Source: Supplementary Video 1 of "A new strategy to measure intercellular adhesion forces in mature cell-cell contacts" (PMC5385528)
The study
The authors use fluidic probe force microscopy (FluidFM: atomic force microscopy with a hollow cantilever connected to a pressure system) to measure how strongly cultured cells hold to glass and to each other. They pull on isolated cells and on cells fully surrounded by neighbours.

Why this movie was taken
It illustrates a force measurement on a human umbilical artery endothelial cell (HUAEC) in a monolayer on gelatin-treated cover glass, in culture medium. The text does not say whether these cells carry a control reporter virus. Single transmitted-light view, with no fluorescent marker. The dark bar entering from the top is the cantilever (36 µm wide, 8 µm opening). In the protocol it approaches a chosen cell at 5 µm/s, pauses 3 s with 800 mbar suction, then retracts 95 µm at 2 to 10 µm/s with suction kept on. Scale bar 20 µm; no clock is printed and the frame interval is not given.

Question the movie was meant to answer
What happens to the targeted cell and to its neighbours when the cell is held by suction and pulled?

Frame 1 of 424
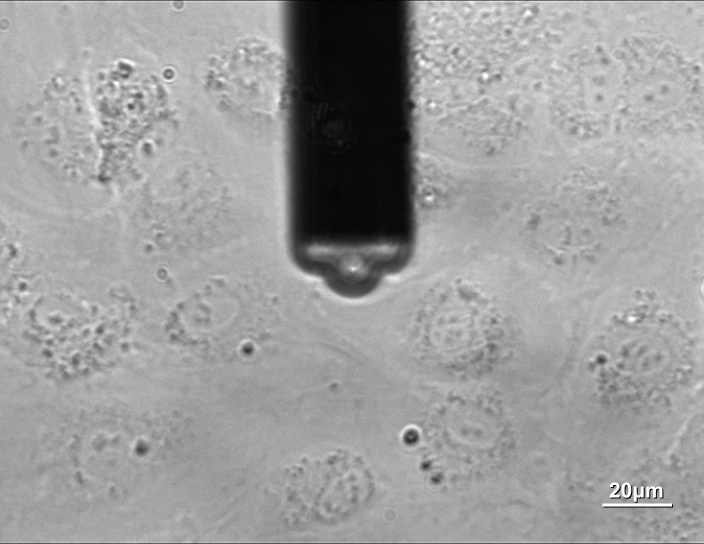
These arterial endothelial cells form a thin, continuous sheet, as they would lining an umbilical artery. Each cell is thickest around its nucleus, where oval nuclei with nucleoli sit in a collar of granules, probably vesicles, lysosomes and mitochondria. The surrounding cytoplasm is so flat that it gives almost no contrast, and neighbouring cells meet at faint lines with no obvious bare glass between them. Nuclei lie roughly 30 to 50 µm apart, which fits broad, well-spread cells.

From other work, integrins anchor such cells to the matrix below, here gelatin plus whatever proteins have adsorbed or been secreted. VE-cadherin junctions, tied through catenins to actin, hold them to each other. Actomyosin tension spreads load across both systems. Pulling one cell upward therefore tests matrix adhesion and junctions together; comparison with isolated cells is needed to separate them.

The sheet now looks intact and at rest: cells near the probe's tip are spread, with no border drawn toward it. One densely granular cell beside a sharp boundary, far from the probe, may be stressed or partly retracted, but it is not evidently affected by the probe. The cantilever hides the cell beneath it, so this frame cannot show whether contact or suction has begun.

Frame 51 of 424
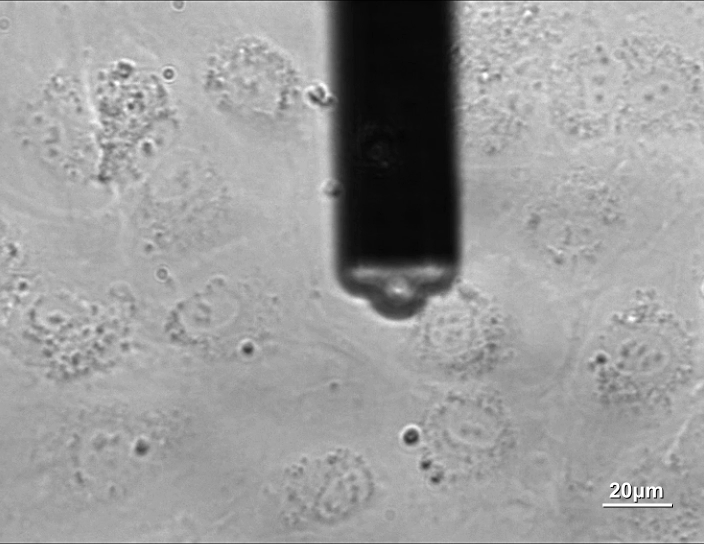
The sheet stays at rest, and the cell about to be tested is probably only now being chosen. The cells held still while the probe was stationary. Then, late in the interval, it slid about 15 µm sideways over the sheet, and its tip now overlaps the edge of one cell's granular perinuclear collar.

No cell followed that slide. The nucleus and granules beside the tip keep their positions, and neighbouring borders are neither bent nor drawn along. A cell gripped by suction would probably have sheared and tugged its neighbours through their junctions, so the probe most likely passed above the monolayer without holding it. This makes it unlikely that suction had already captured a cell at the start.

The sheet uncovered by the move shows no tear, and one cell's collar emerges intact beside a few refractile bodies, perhaps debris or blebs. Aiming near the nucleus would make sense: the cell is thickest there, giving the opening more to seal against.

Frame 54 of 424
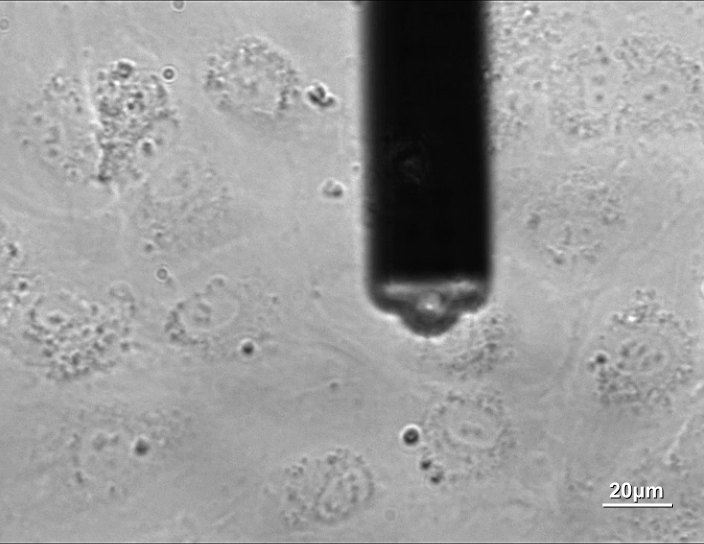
The monolayer still carries no visible load, and the choice of cell looks clearer: the probe has moved about 10 µm farther in small steps, so its tip now covers part of the nuclear region it was beside before. The part of this cell's granular collar that remains in view keeps its place, and the nearest neighbour's nucleus is neither displaced nor deformed. The loss of the nuclear outline is therefore best read as the probe covering it, not as the nucleus moving or being drawn in.

The steady cell positions suggest that the tip is still gliding above the membrane, or touching it too lightly to shear the cortex. Strong suction would probably have coupled the cell to this sideways motion. The small refractile bodies uncovered beside the shaft also stayed put, so they probably rest on or stick to the sheet rather than to the probe. Integrin and cadherin bonds have apparently not yet been tested.

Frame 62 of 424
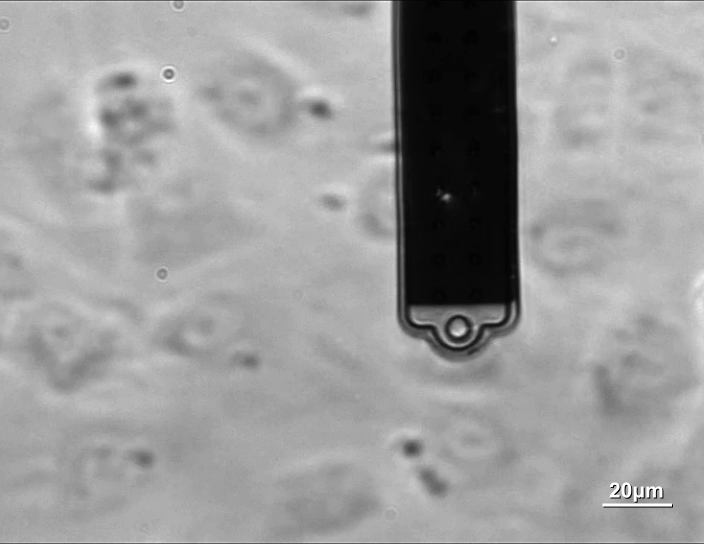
The monolayer is still mechanically untouched, and the target cell now sits beneath the probe's opening with its bonds unloaded. The probe moved another 9 µm or so and stopped, placing the opening over the target's nucleus, within roughly 4 µm of its centre, while the neighbouring nuclei and borders held still. Suction here would press on the thickest, stiffest part of the cell, so the pull should enter near the middle and reach the junctions only by way of the thin cytoplasm around it.

The focus then rose to the cantilever, so the simultaneous loss of nuclear and granule detail across the sheet, with a small common shift, is optical rather than rounding or detachment. Because the opening and the cells cannot be sharp together, the probe must hang clearly above these flat cells, probably by many micrometres. That settles the earlier doubt about light touch in favour of free gliding, and explains why nothing sheared.

The refractile bodies beside the shaft blur along with the cells, supporting their attachment to the sheet. Integrin and cadherin adhesions therefore still carry only the cells' own resting tension, presumably actomyosin-based.

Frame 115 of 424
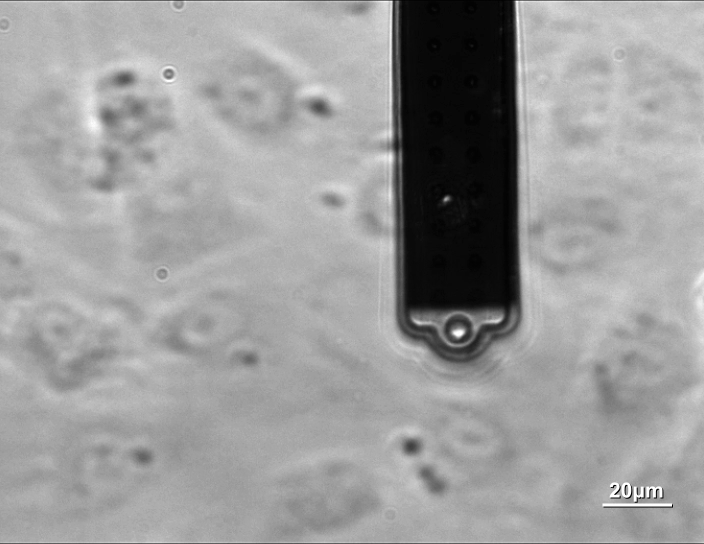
The monolayer is still unloaded, and the gap between the target cell and the opening may now be starting to close. The cells first lost more detail, then nuclei and granular collars slowly and slightly sharpened again across the whole sheet. The probe, after an early defocus, sharpened slowly too. A slow refocus toward the sheet could produce both changes, so this interval alone does not prove that cells and probe are drawing together, although the steady pace fits the protocol's approach step.

Contact is not evident. The nearest neighbour's nucleus and the paired refractile bodies keep their spacing, and no border bends toward the tip, so neither pushing nor pulling is reaching the neighbours through the junctions. A pale band has appeared between the tip and the nearest neighbour. It arose with the blur, before any grip, so it comes from defocus rather than from lifted cytoplasm or an opened border. The bright spot in the opening appeared with the same early defocus and then stayed, so it is probably a lens effect rather than membrane being sucked in.

The cells are still strongly out of focus, so even a light touch is unlikely, and integrin and cadherin bonds show no sign of added load.

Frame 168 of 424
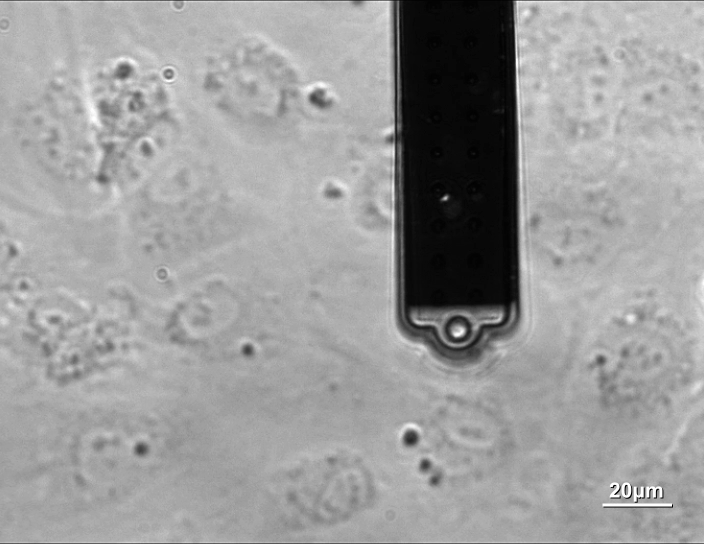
The monolayer still looks unloaded, while the remaining gap between the target cell and the opening is closing. Nuclei, nucleoli and individual perinuclear granules sharpened steadily across the sheet. The probe's tip is now about as sharp as at frame 62, yet the cells are much clearer than they were then, so their separation has really shrunk. That supports a vertical approach rather than a cellular response or a simple refocus. Granule contrast has regained only about two-fifths of its fully focused level, so a gap, probably of several micrometres, remains.

The cells also shifted together by about 2 µm, near and far from the tip alike. This is better explained by movement of the stage or optics than by pulling, since force passed through junctions should be greatest in adjacent cells and fade with distance. The nearest neighbour keeps its oval nucleus and its spacing from the refractile bodies, and no border tightens toward the tip. Integrin and cadherin bonds therefore show no added load, and indentation of the target's soft cortex is unlikely yet.

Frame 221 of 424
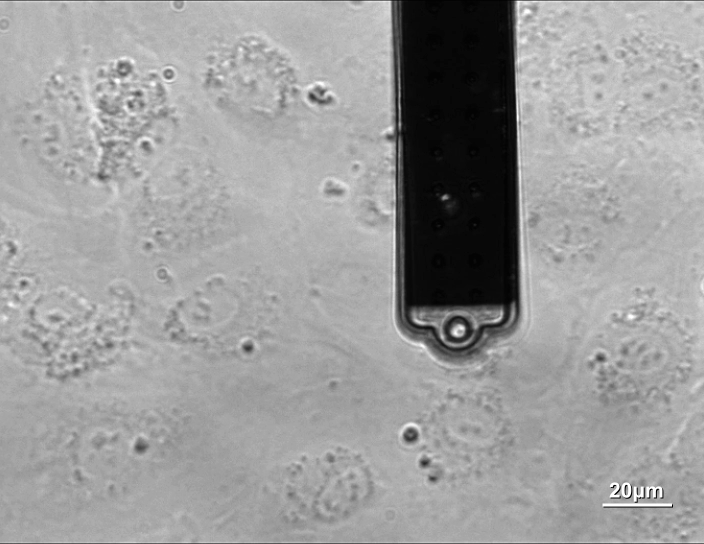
The target cell has now very probably met the probe, but its bonds show no pulling load. Nuclei and granules kept sharpening until about frame 192, then the whole sheet stopped changing abruptly and stayed still for the remaining 30 frames, with cells and probe in focus together. That fits the end of the approach and the start of the suction pause. The tip and the inside of its opening went on changing for about 15 frames after the sheet stopped, then settled. A change confined to the tip suggests that the soft perinuclear cortex was yielding beneath the probe, being drawn against the 8 µm aperture, or both, although relaxation of the cantilever could contribute.

Granules of the target's perinuclear collar now show just beyond the tip and hold their place, so its cytoplasm is not visibly being dragged toward the opening. If suction is on, it draws only a small patch of membrane and cortex, hidden under the probe.

The nearest neighbour keeps its oval nucleus, granular collar and spacing from the refractile bodies. Any local indentation or suction is therefore not visibly deforming adjacent cells through the junctions; the slight shift shared across the sheet is not a pull.

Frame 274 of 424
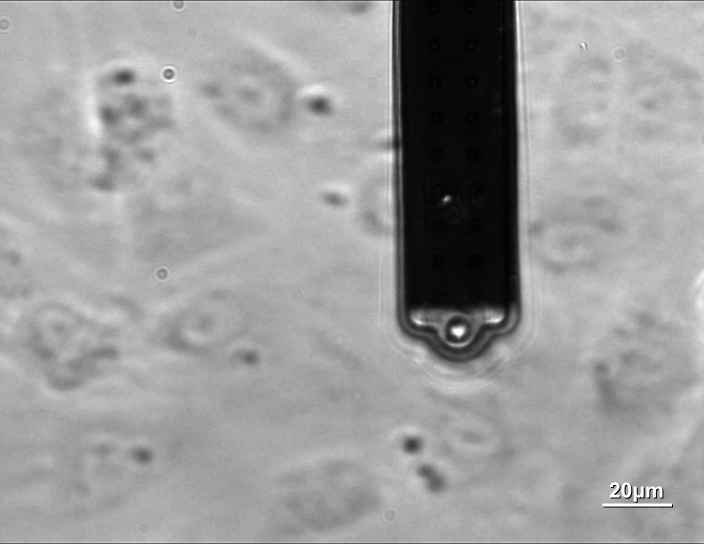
Pulling has begun, so the target's integrin and cadherin bonds should be taking load if suction has captured it. After the still phase, which fits the suction pause, nuclei and granules blur progressively across the sheet from about frame 237, while the probe's tip softens only a little. This reverses the approach at roughly twice its pace, as a 10 µm/s retraction after a 5 µm/s approach would; the tip would then be some 25 µm above the sheet by now.

Despite that separation, no neighbour visibly responds. The nearest neighbour's nucleus stays oval, and its refractile bodies follow the common shift of about 2 µm to within a few tenths of a micrometre. The neighbour has therefore not been drawn along, and matrix adhesion is probably keeping it down. The target may be stretching upward between the opening and its edges, or a local patch of membrane may be lengthening; the blur hides which.

The target's granules beyond the tip fade, and a pale band with faint streaks appears there. The same band was equally strong at matching blur during the approach, before any grip, so it is optical and not lifted cytoplasm. The opening's spot also brightens, which does not prove membrane capture. No border tear or detached cell is visible.

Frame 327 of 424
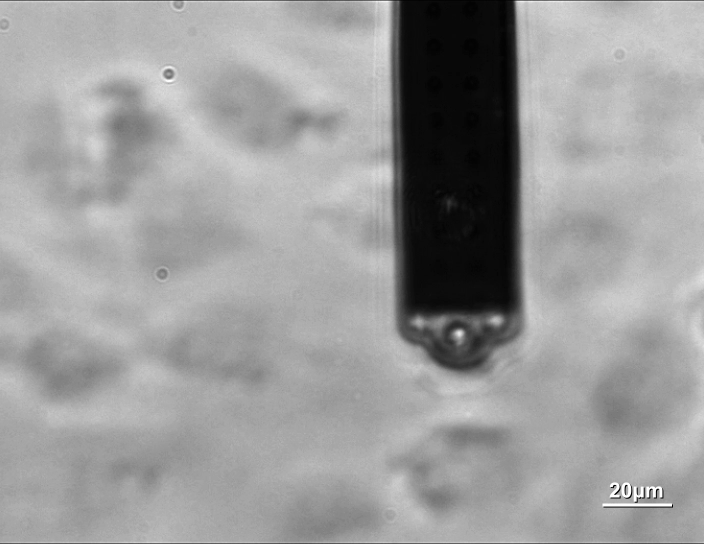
The target cell is now held by suction and is coming off in steps, while the nearest neighbour recoils from it. Dark, folded material spread over the opening abruptly at about frame 280, extended to the tip's edge around 291, jumped again near 299 and 315, and trailed a short streak from one side. The streak vanished within about two frames, near 319, leaving a more compact mass. These jumps are confined to the tip; distant cells only blur smoothly. They fit a spread cell giving way attachment by attachment, then a last visible link snapping back under cortical tension. Whether each link was a junction, a matrix adhesion, a retraction fibre or a membrane tether cannot be told.

The nearest neighbour stays down but is not unaffected. Between about frames 281 and 314 the refractile body on its gap-facing flank moved roughly 3 µm away from the target relative to distant cells, while the pair farther back moved only 1 to 1.5 µm. The approach showed no such shift at matching blur. This happened before the streak broke, so part of the border probably yielded while another link still held. In thrombin-treated human endothelium, borders likewise recoil rapidly, attributed to actomyosin pre-stress (PMC4320108). As the streak broke, the neighbour's edge facing the tip had darkened into a band, probably a thickening margin. Its matrix adhesion holds while its junction with the target yields.

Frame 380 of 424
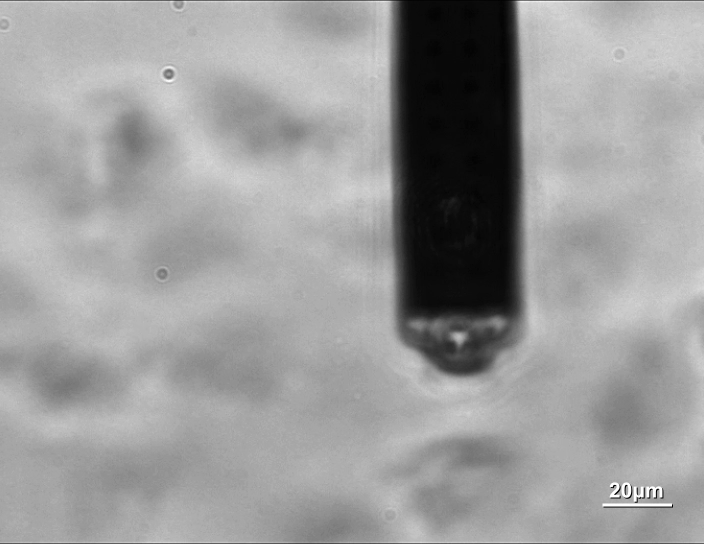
The captured cell most likely stays on the probe as a compact body, now carried farther above the sheet with no visible link to it. The sheet blurs further until about frame 370 and then holds still, which fits the end of the 95 µm retraction. The rounded mass stays around the opening throughout, protruding only a micrometre or so farther and with no new streak or jump. Its persistence supports real capture over a passing optical effect, though the probe tip contributes to the outline and softens slightly too, so small shape changes cannot be read as contraction. The absence of further sudden changes suggests that whatever attachments were visibly resisting had already given way. Whether the whole cell came away, or some cytoplasm stayed behind, is unclear.

The neighbours remain on the matrix. The nearest one shifts by about 4 µm and the others by 2.5 to 3.5 µm in the same direction, mostly the common drift that accompanies defocus. Its dark edge facing the tip persists at the same strength but broadens with defocus, so the shape of any gap there stays unresolved. No neighbour is seen recoiling further, being dragged up or spreading into the vacated area.

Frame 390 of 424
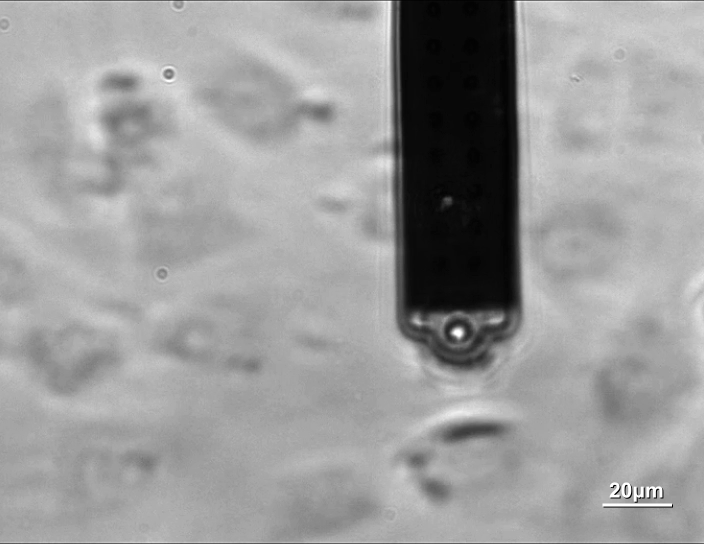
The neighbours are staying attached, and the nearest one probably now has a raised or thickened free margin where it faced the target. Detail returns across the sheet while the probe's outline and opening change too, so this is mainly a downward refocus, not cells rising. Nuclei and granular collars reappear in distant cells, and near and distant cells shift back together by about 3 µm, with no cell seen displaced alone.

The nearest neighbour's edge sharpens into a dark crescent about 20 µm long beside a pale band, so the band that darkened during the pull is a real structure and not just defocus. Loss of cadherin links could let actomyosin tension draw such a margin back and thicken it, though a remnant of the target's cytoplasm could look similar. Its steady place relative to other cells argues against ongoing recoil or spreading.

The target's material stays around the opening, and pale lobes begin to show beyond its compact core, consistent with continued capture. Whether the vacated area is bare, or whether part of the target remains there, is still unclear.

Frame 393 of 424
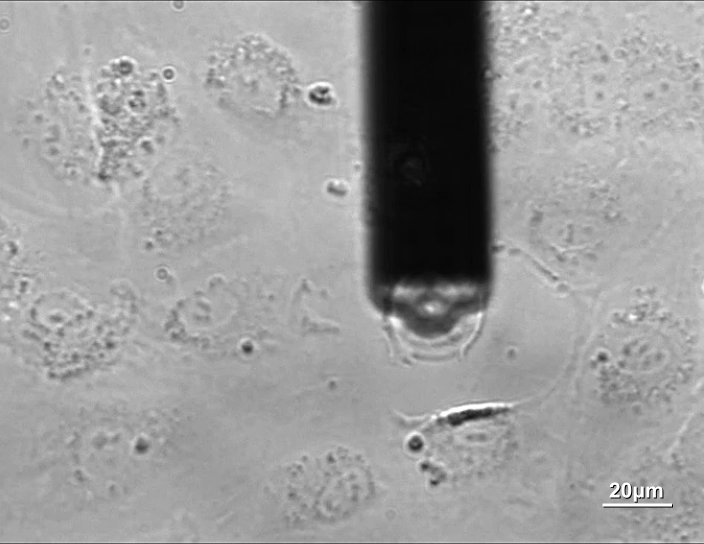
The target cell has left a gap in the sheet, while its neighbours stay spread and attached. With focus lowered onto the sheet, a thin line curves from beside the probe, past one neighbour, to the nearest neighbour's dark margin. The area inside is smooth, with no nucleus or granular collar in view, so the line probably marks neighbour edges exposed when cadherin junctions gave way. The gap's far side is unclear, and thin angular wisps nearby may be membrane or retraction-fibre residue.

The nearest neighbour has been pushed or has recoiled out of shape. Its nucleoli sit about 2.5 µm farther from the target's side than before contact, and the granules that flanked the nucleus there have given way to a sharp, thickened ridge ending in a fine spike. The other neighbours' nuclei stayed within about half a micrometre, so the disturbance is one-sided. A folded or retracted edge fits, perhaps with torn target membrane on it.

The captured cell hangs as a translucent skirt with two ragged ends. The skirt is sharpest together with the sheet and blurred when the tip is sharp, so it reaches well below the opening; the earlier compact outline was partly defocus. Those ends may be torn lamella or former attachments; no strand visibly joins them to the sheet. The margins hold steady once sharp, so nothing is closing the gap yet.

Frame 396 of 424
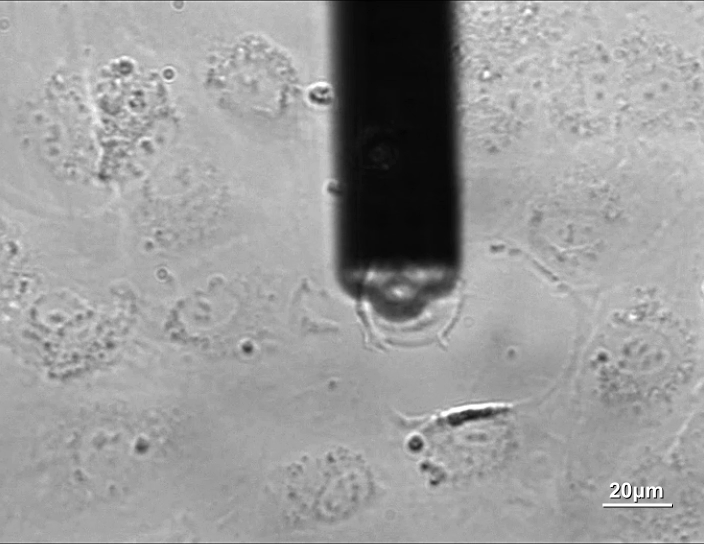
The captured cell now seems free of the sheet but moves as a soft body, not rigidly with the probe. The probe slides sideways and back by about 10 µm in all, and the translucent skirt goes with it but lags: its leading, forked end falls about 1.5 µm behind the opening and its trailing end about 3 µm, so the ends draw apart by 1.5 µm or so. Drag from the medium on a compliant, suspended cell could do this; because the skirt hangs low, a light brush against the sheet or an unseen tether could too.

The nearest neighbour's thick ridge and fine spike, the curved line and the angular wisps all stay put. If cadherin junctions or membrane tethers of any strength still joined target and neighbours, this shift should have tugged at least one margin. Very thin, slack tethers could escape notice.

The move uncovers more smooth area, without a nucleus or granular collar, inside the curved line. The line's far end breaks into short segments, perhaps torn or folded membrane left on the neighbours' edge. Farther up the shaft, another neighbour's granular collar emerges intact, so the damage looks confined to the target's territory and the edges bordering it. Matrix adhesion still holds the neighbours spread, and no margin is advancing into the gap.

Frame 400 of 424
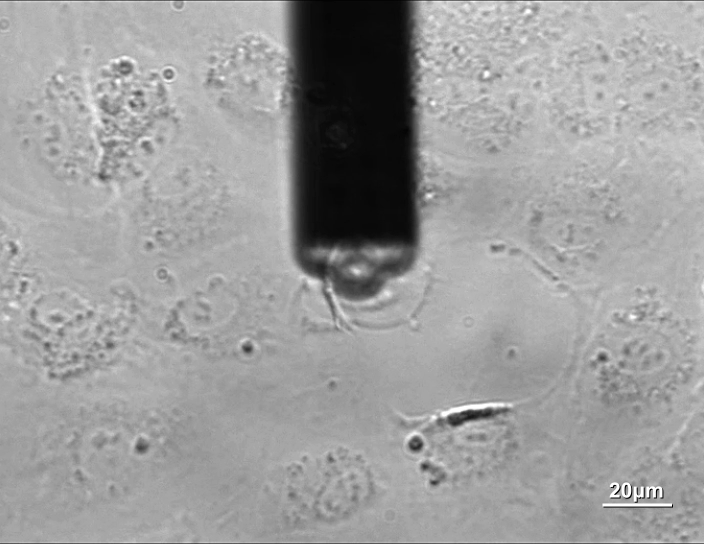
The captured target hangs as a soft, flexible sheet, gripped near the opening and otherwise apparently free. As the probe slides about 12 µm sideways and somewhat back along its shaft, the translucent skirt and its ragged ends follow but lag, both ends falling roughly another 3 µm behind the opening while keeping their spacing. The whole skirt is thus swinging behind the grip rather than being pulled out further. Drag from the medium on a compliant cell would produce this trailing. Contact with the sheet or a hidden tether could too, but no strand appears and no margin is tugged, so drag is the likelier cause.

The neighbours stay attached: the thick ridge with its spike, the curved line and its broken segments hold their positions. The probe uncovers more smooth territory beside the segments, still without a second nucleus, and bright granules farther up the shaft that probably belong to a neighbour. No margin is spreading into the gap, and its far side remains unresolved.

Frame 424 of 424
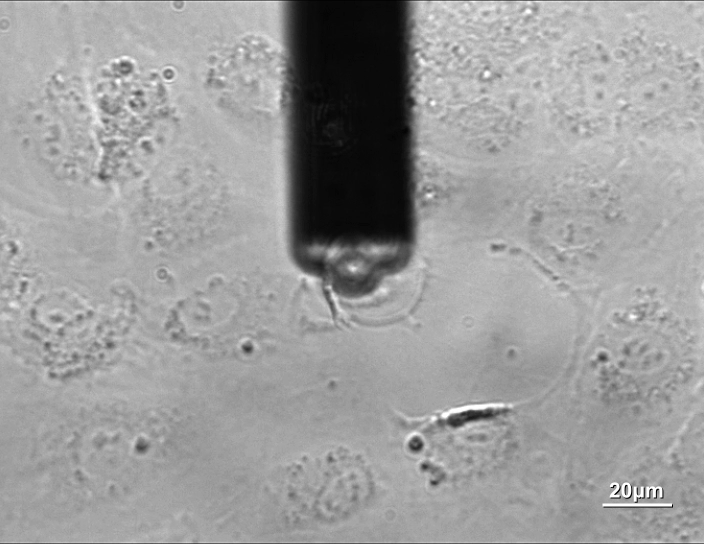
The captured cell stays on the probe, and its neighbours remain spread and attached around the gap to the end of the movie. The probe makes one last shift of about 1.5 µm, then stops, and no strand appears. At rest the skirt does not swing back toward the opening: its trailing end holds within about 0.2 µm, and the forked end creeps nearly 1 µm farther the same way, narrowing the skirt slightly. I earlier favoured drag, but drag alone should fade once the probe stops, so the lag probably reflects lasting rearrangement of soft cell material, with contact or an unseen tether still possible.

The nearest neighbour's ridge and spike, the curved line and its broken segments do not move, so no closure is visible. In other human endothelial cultures, local lamellipodia fill gaps between cells (PMC4320108); nothing of that kind has started here.

The movie thus supports local failure of both adhesion systems: the target's matrix bonds and its junctions gave way, while the neighbours' own matrix bonds held. Which failed first, and whether fragments of the target remain, cannot be seen.

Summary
The endothelial sheet resists removal of a cell through two linked systems, known from other work: integrins on the matrix below, and VE-cadherin junctions carrying tension between neighbours' actomyosin. Times are frame numbers because no interval is given. At frame 1 the sheet was intact and the target's nucleus and granules were visible. The probe stopped over the target's nucleus by frame 57 without dragging any cell, then approached until about frame 192, when the sheet stopped moving and contact was probable. It stayed until about 236, then retracted until about 370. If the pause was the protocol's 3 s, these lengths and the roughly doubled pace fit a 5 µm/s approach and a 10 µm/s pull. No neighbour responded visibly until about frame 280. Dark material then spread over the opening in abrupt steps, and the last visible streak vanished near 319, roughly 55 µm into the pull on those assumptions. Meanwhile, at frames 281 to 314, the nearest neighbour's gap-facing side moved about 3 µm away. From frame 393 the target's former territory lacked its nucleus and granular collar, bordered by neighbours' edges and a thick ridge. Through frames 393 to 424 the captured material followed the probe as a soft, ragged, lagging skirt, with no visible tether. The neighbours remained spread, and no margin advanced into the gap.

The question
The movie answers this largely. Frames 1 and 393 to 424 show that the target left the sheet, since its nucleus and granules disappeared from their original place, and that its neighbours stayed attached rather than peeling away with it. Material at the opening (frames 280 to 424) indicates that the probe carried the cell, although no nucleus is resolved there, so complete removal is unproven. The target gave way in steps rather than all at once. The neighbours were not wholly unaffected: the nearest one was displaced and acquired a thick margin facing the gap, while the others' nuclei stayed within about half a micrometre. Defocus between frames 237 and 390 hides how junctions stretched and whether they or matrix bonds failed first. No force is displayed.

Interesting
The nearest neighbour probably recoiled while the target was still partly attached. Its gap-facing refractile body moved about 3 µm and its nucleoli about 2.5 µm away from the gap relative to distant cells, while its paired bodies farther back moved about 1 µm. Most of this came before the last streak broke. Lost junctional tension could explain it, as borders released by thrombin also recoil (PMC4320108); a push from the peeling target is possible. Confidence is high in the movement, moderate in the cause. Tracking beads or focal adhesions with and without myosin inhibition would test it.

The ridge, about 20 µm long, may be the neighbour's folded lamella or torn target membrane. It darkened around the time the streak broke. Confidence is high that it is a real structure, low about whose it is. Differently labelled cells, mixed before plating, would identify it.

Broken segments and angular wisps around the gap suggest uneven rupture, perhaps leaving membrane or junction fragments behind. Confidence is low to moderate. Live VE-cadherin, membrane and integrin labels would show whether bonds separated or membrane tore; longer imaging would show whether fragments affect closure.

